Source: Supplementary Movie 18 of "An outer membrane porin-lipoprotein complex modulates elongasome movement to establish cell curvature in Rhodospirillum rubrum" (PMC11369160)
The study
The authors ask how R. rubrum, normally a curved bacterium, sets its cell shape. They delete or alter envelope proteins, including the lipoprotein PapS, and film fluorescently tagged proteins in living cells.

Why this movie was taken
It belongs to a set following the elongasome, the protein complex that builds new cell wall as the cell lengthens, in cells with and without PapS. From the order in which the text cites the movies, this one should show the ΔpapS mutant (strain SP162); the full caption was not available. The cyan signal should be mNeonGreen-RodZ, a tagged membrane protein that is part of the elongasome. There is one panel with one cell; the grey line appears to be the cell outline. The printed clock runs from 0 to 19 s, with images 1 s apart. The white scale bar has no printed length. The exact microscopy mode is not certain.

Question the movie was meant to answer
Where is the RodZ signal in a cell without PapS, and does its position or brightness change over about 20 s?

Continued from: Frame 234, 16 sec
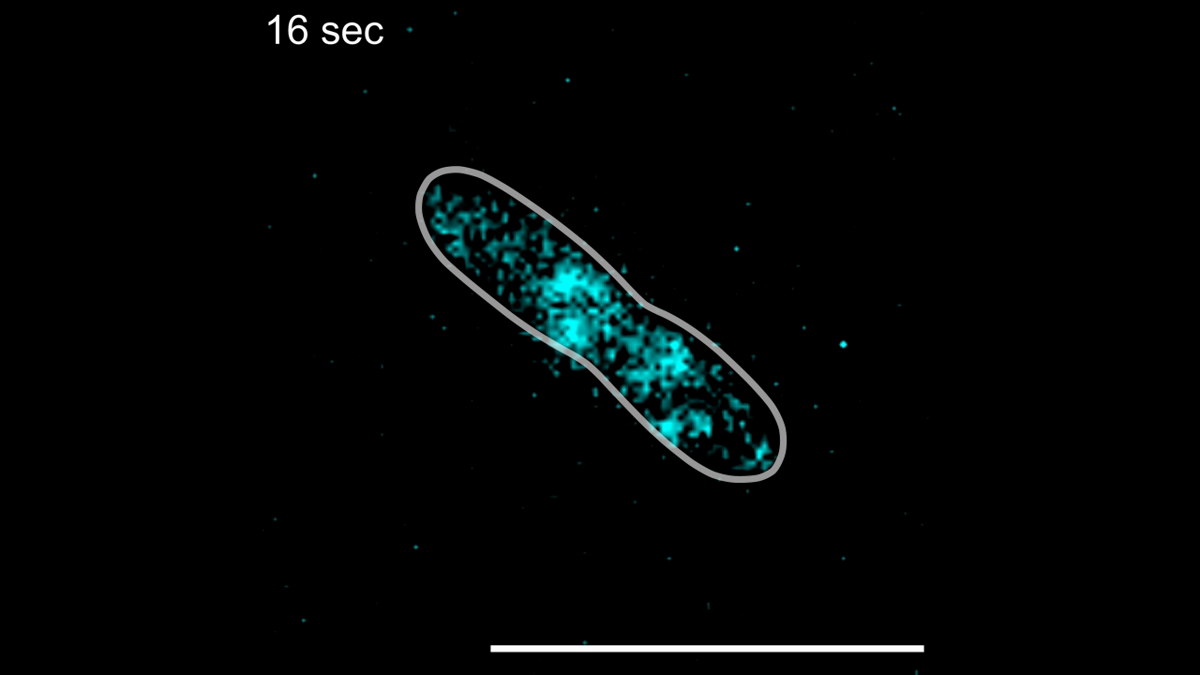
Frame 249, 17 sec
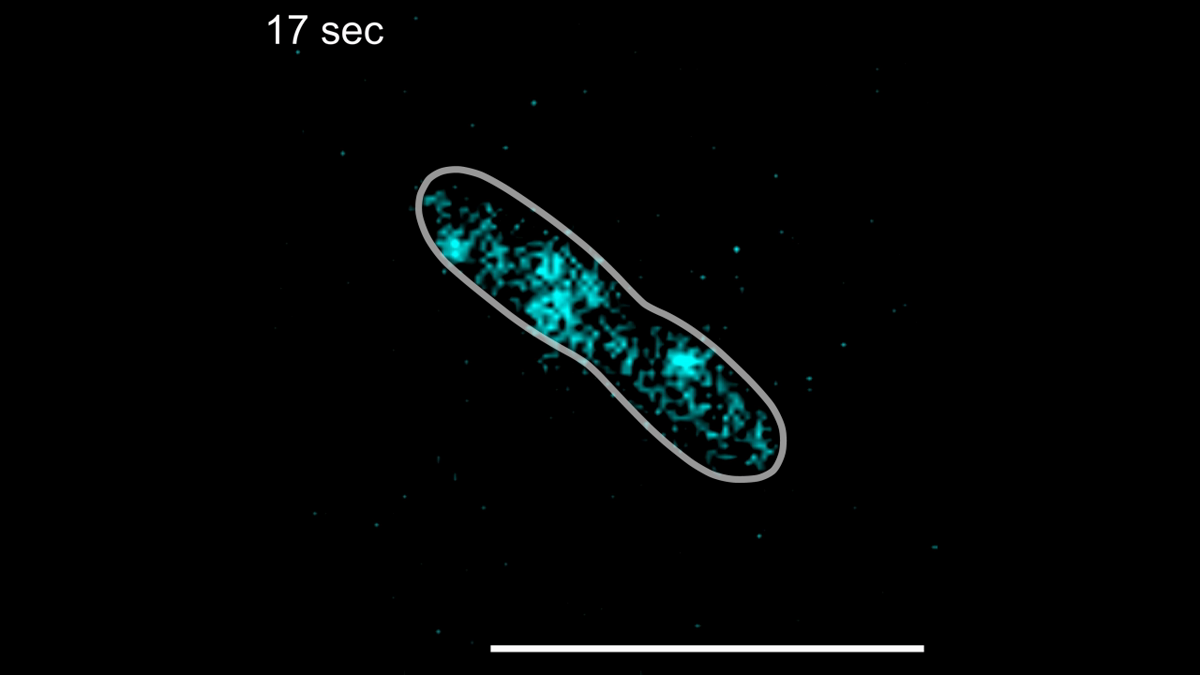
RodZ moves away from the constriction in both halves, leaving the neck sparser and the dense assemblies on either side of it. In the richer half the paired patches persist for a second but dim and break into looser, connected clusters, lying about a twentieth of the cell length closer to the pole. In the other half, the patch near one flank tightens into a compact focus slightly farther from the neck, while its partner near the opposite flank disperses. Because these shifts are in opposite directions, drift of the whole cell cannot explain them; diffusion with uneven loss and recapture probably can.

A compact RodZ focus also gathers on one flank near the richer half's pole, where only weak signal lay at 16 s. That region has now gathered RodZ more than once, so local capture, perhaps by MreB, is plausible, though chance gathering or a focus change remains possible. The looser clusters do not form a clear band, giving no support to the oblique hoop I considered at 16 s.

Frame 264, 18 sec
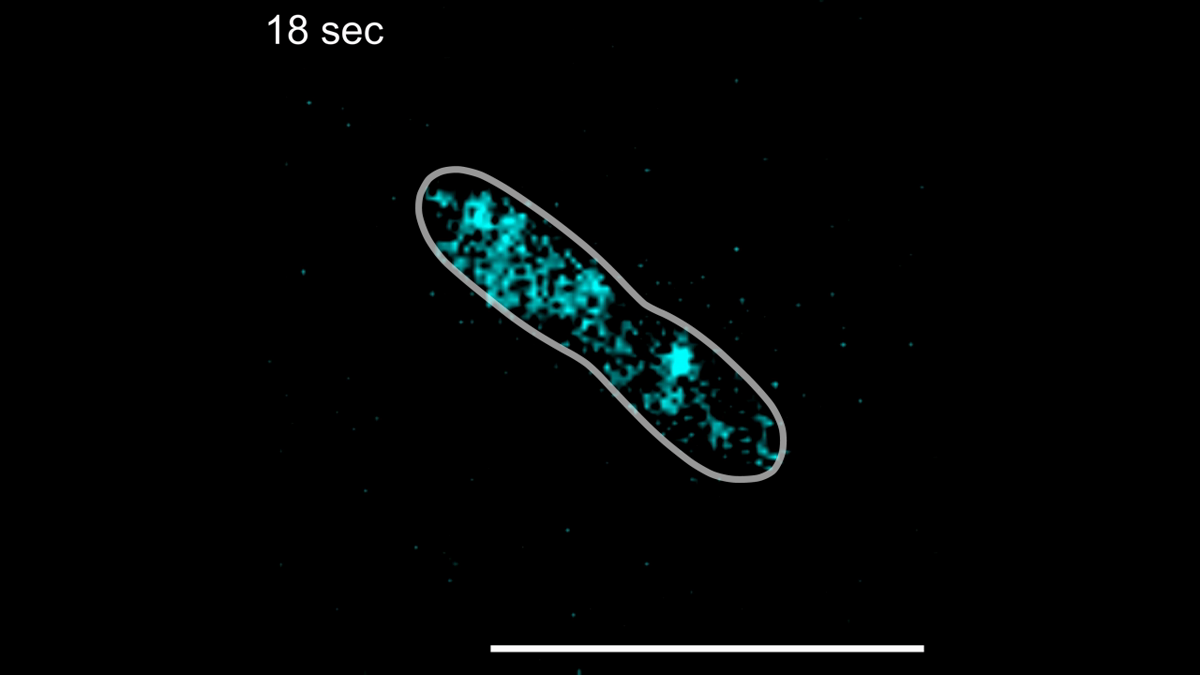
RodZ behaves differently in the two halves during the same second. In the poorer half, the compact focus beyond the neck holds its place and stays compact, having been a looser patch at 16 s and tight at 17 s. It has stayed within about two hundredths of the cell length for 2 s, comparable to the flank patch that held still from 10 to 11 s but for longer, so RodZ here is probably held, perhaps by MreB, rather than diffusing freely. Such a small displacement is also compatible with slow, wall-driven motion, but two seconds cannot separate that from no motion.

In the richer half, the paired patches disperse into a loose network reaching toward the pole. The focus on one flank near that pole vanishes as another appears about midway across the cell, weakening the local capture site I suggested at 17 s. A uniform focus change or bleaching cannot easily explain these opposite outcomes; uneven capture from a mobile pool can. The neck keeps only weak RodZ, its lowest share so far, and the imbalance between halves reaches about twofold.

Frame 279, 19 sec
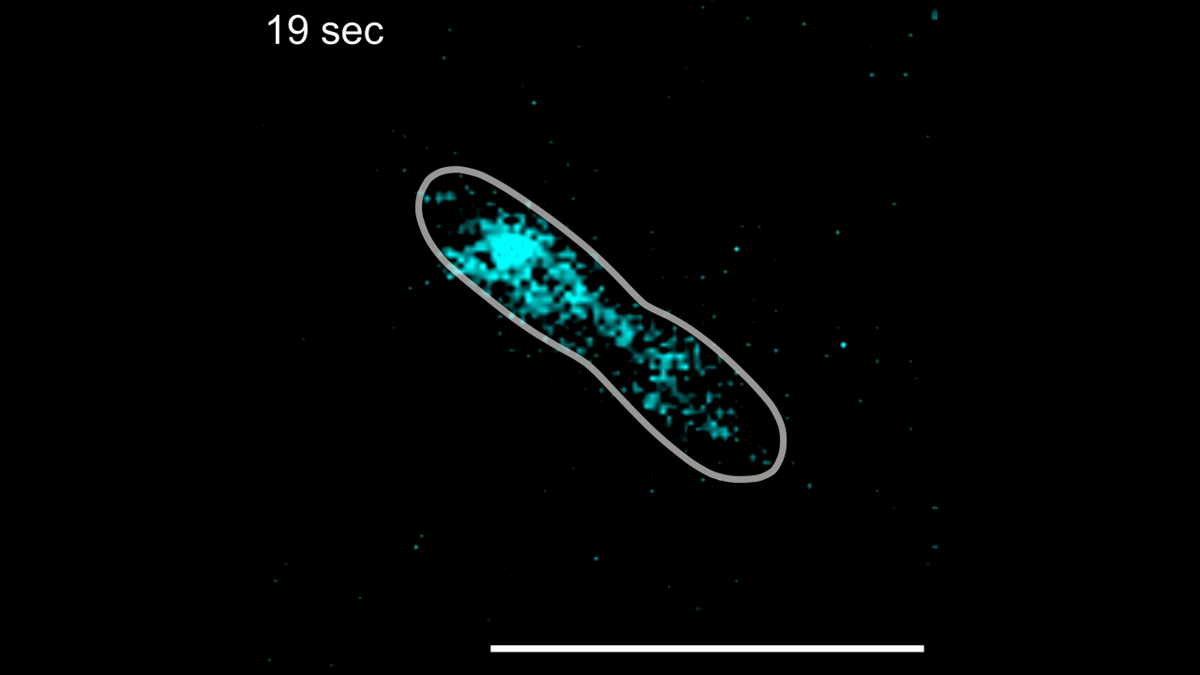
RodZ builds a new dense assembly in the richer half, well away from the constriction, as the compact focus in the poorer half breaks into loose, weaker patches. That focus was therefore held for only about two seconds, which weakens the slow, wall-driven motion I allowed at 18 s. The new assembly spans nearly half the cell's width and sits about a tenth of the cell length from the 18 s focus, where the network was only moderate. Signal elsewhere falls by about as much as the assembly gains, as expected if RodZ converged there and was captured, perhaps by MreB, though a focus change could look similar. The halves now differ almost threefold, the widest gap in the movie, and a thin trail of RodZ again crosses the neck.

Like the 14 s spot, it formed within a second, but closer to the pole, so such assemblies have no fixed site. Over 19 s, RodZ in this cell is mobile and unevenly clustered, usually richer in one half, with no sustained directed path. In the film that should show the PapS-containing counterpart (Movie 16), the brightest RodZ instead stays on the outer flank of a curved cell for the same 19 s, which suggests, from one cell each, that PapS helps hold it there.

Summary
In other rod-shaped bacteria, RodZ links MreB filaments beneath the inner membrane to the enzymes that insert new wall, so its placement can influence where the wall grows. In this presumed ΔpapS cell, nearly straight and constricted, RodZ occurred in both halves as changing patches. It clustered beside the constriction at 0 s, spread through one half at 6 s, was shared equally between halves at 11 s and gathered at the neck at 12 s. A compact assembly formed at 14 s and weakened over the next two seconds. By 16 s patches lay on both sides of the neck, and at 19 s a dense assembly stood well away from it. Diffusion with brief capture, perhaps by MreB, explains these changes better than steady wall-driven motion. One caution: specks outside the cell brighten while the cell's mean signal falls by about 30%, so the display was probably rescaled as RodZ bleached. Fewer emitting molecules would make patches look grainier, and some sudden gains may be exaggerated.

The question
The movie largely answers. RodZ lies along both halves, patchily, on either flank and sometimes near the poles, usually more in one half. Its distribution changes within seconds: compare 0, 6, 12, 16 and 19 s. No enrichment at the neck, flank or pole lasts throughout, and I see no sustained directed path. Local relative brightness changes, most strikingly at 14 and 19 s, but probable rescaling and focus changes prevent a verdict on total RodZ. One-second images cannot reliably link individual clusters, and slow complexes could be hidden.

The likely PapS-containing counterpart is Movie 16, identified by order, with the same interval and scale-bar size. There RodZ keeps its brightest patch on the outer flank of a curved cell for all 19 s, slowly resolving into two or three foci. The coarse RodZ pattern barely changes from one second to the next in that cell (correlation 0.97), but is substantially reshuffled here (0.62). Graininess alone is unlikely to explain that gap. Losing PapS therefore probably frees RodZ from a stable place on the outer curve, although this is one cell of each kind and their brightness, focal plane and division stage may differ.

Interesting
First, RodZ is usually richer in one half of the constricted cell (about 1.6-fold at 6 s and almost threefold at 19 s, weaker at 12 and 16 s, equal at 10–11 s). The future daughters might differ in wall growth, or the cell may be tilted, though a fixed tilt would not let the halves equalise. Confidence is low; three-dimensional imaging of many cells with a membrane dye and a wall-synthesis label would test it.

Second, RodZ visits the constriction without staying (strong at 1–2 and 12–15 s, depleted at 11 and 17–18 s). In E. coli, RodZ joins the division site [PMC6946637]; here it may do so only transiently, with sidewall growth continuing beside the neck. Confidence is low; co-imaging with FtsZ and a wall label would test it.

Third, dense assemblies appear within a second (14 and 19 s). At 19 s the rest of the cell loses about as much signal as the assembly gains, which fits gathering of existing RodZ; at 14 s it does not. Capture by MreB is possible, but noise, focus, bleaching and rescaling remain alternatives, so confidence is low. Fixed cells would measure false flicker; single-molecule tracking of RodZ, with MreB disrupted by A22 if it works in this species, would test capture.

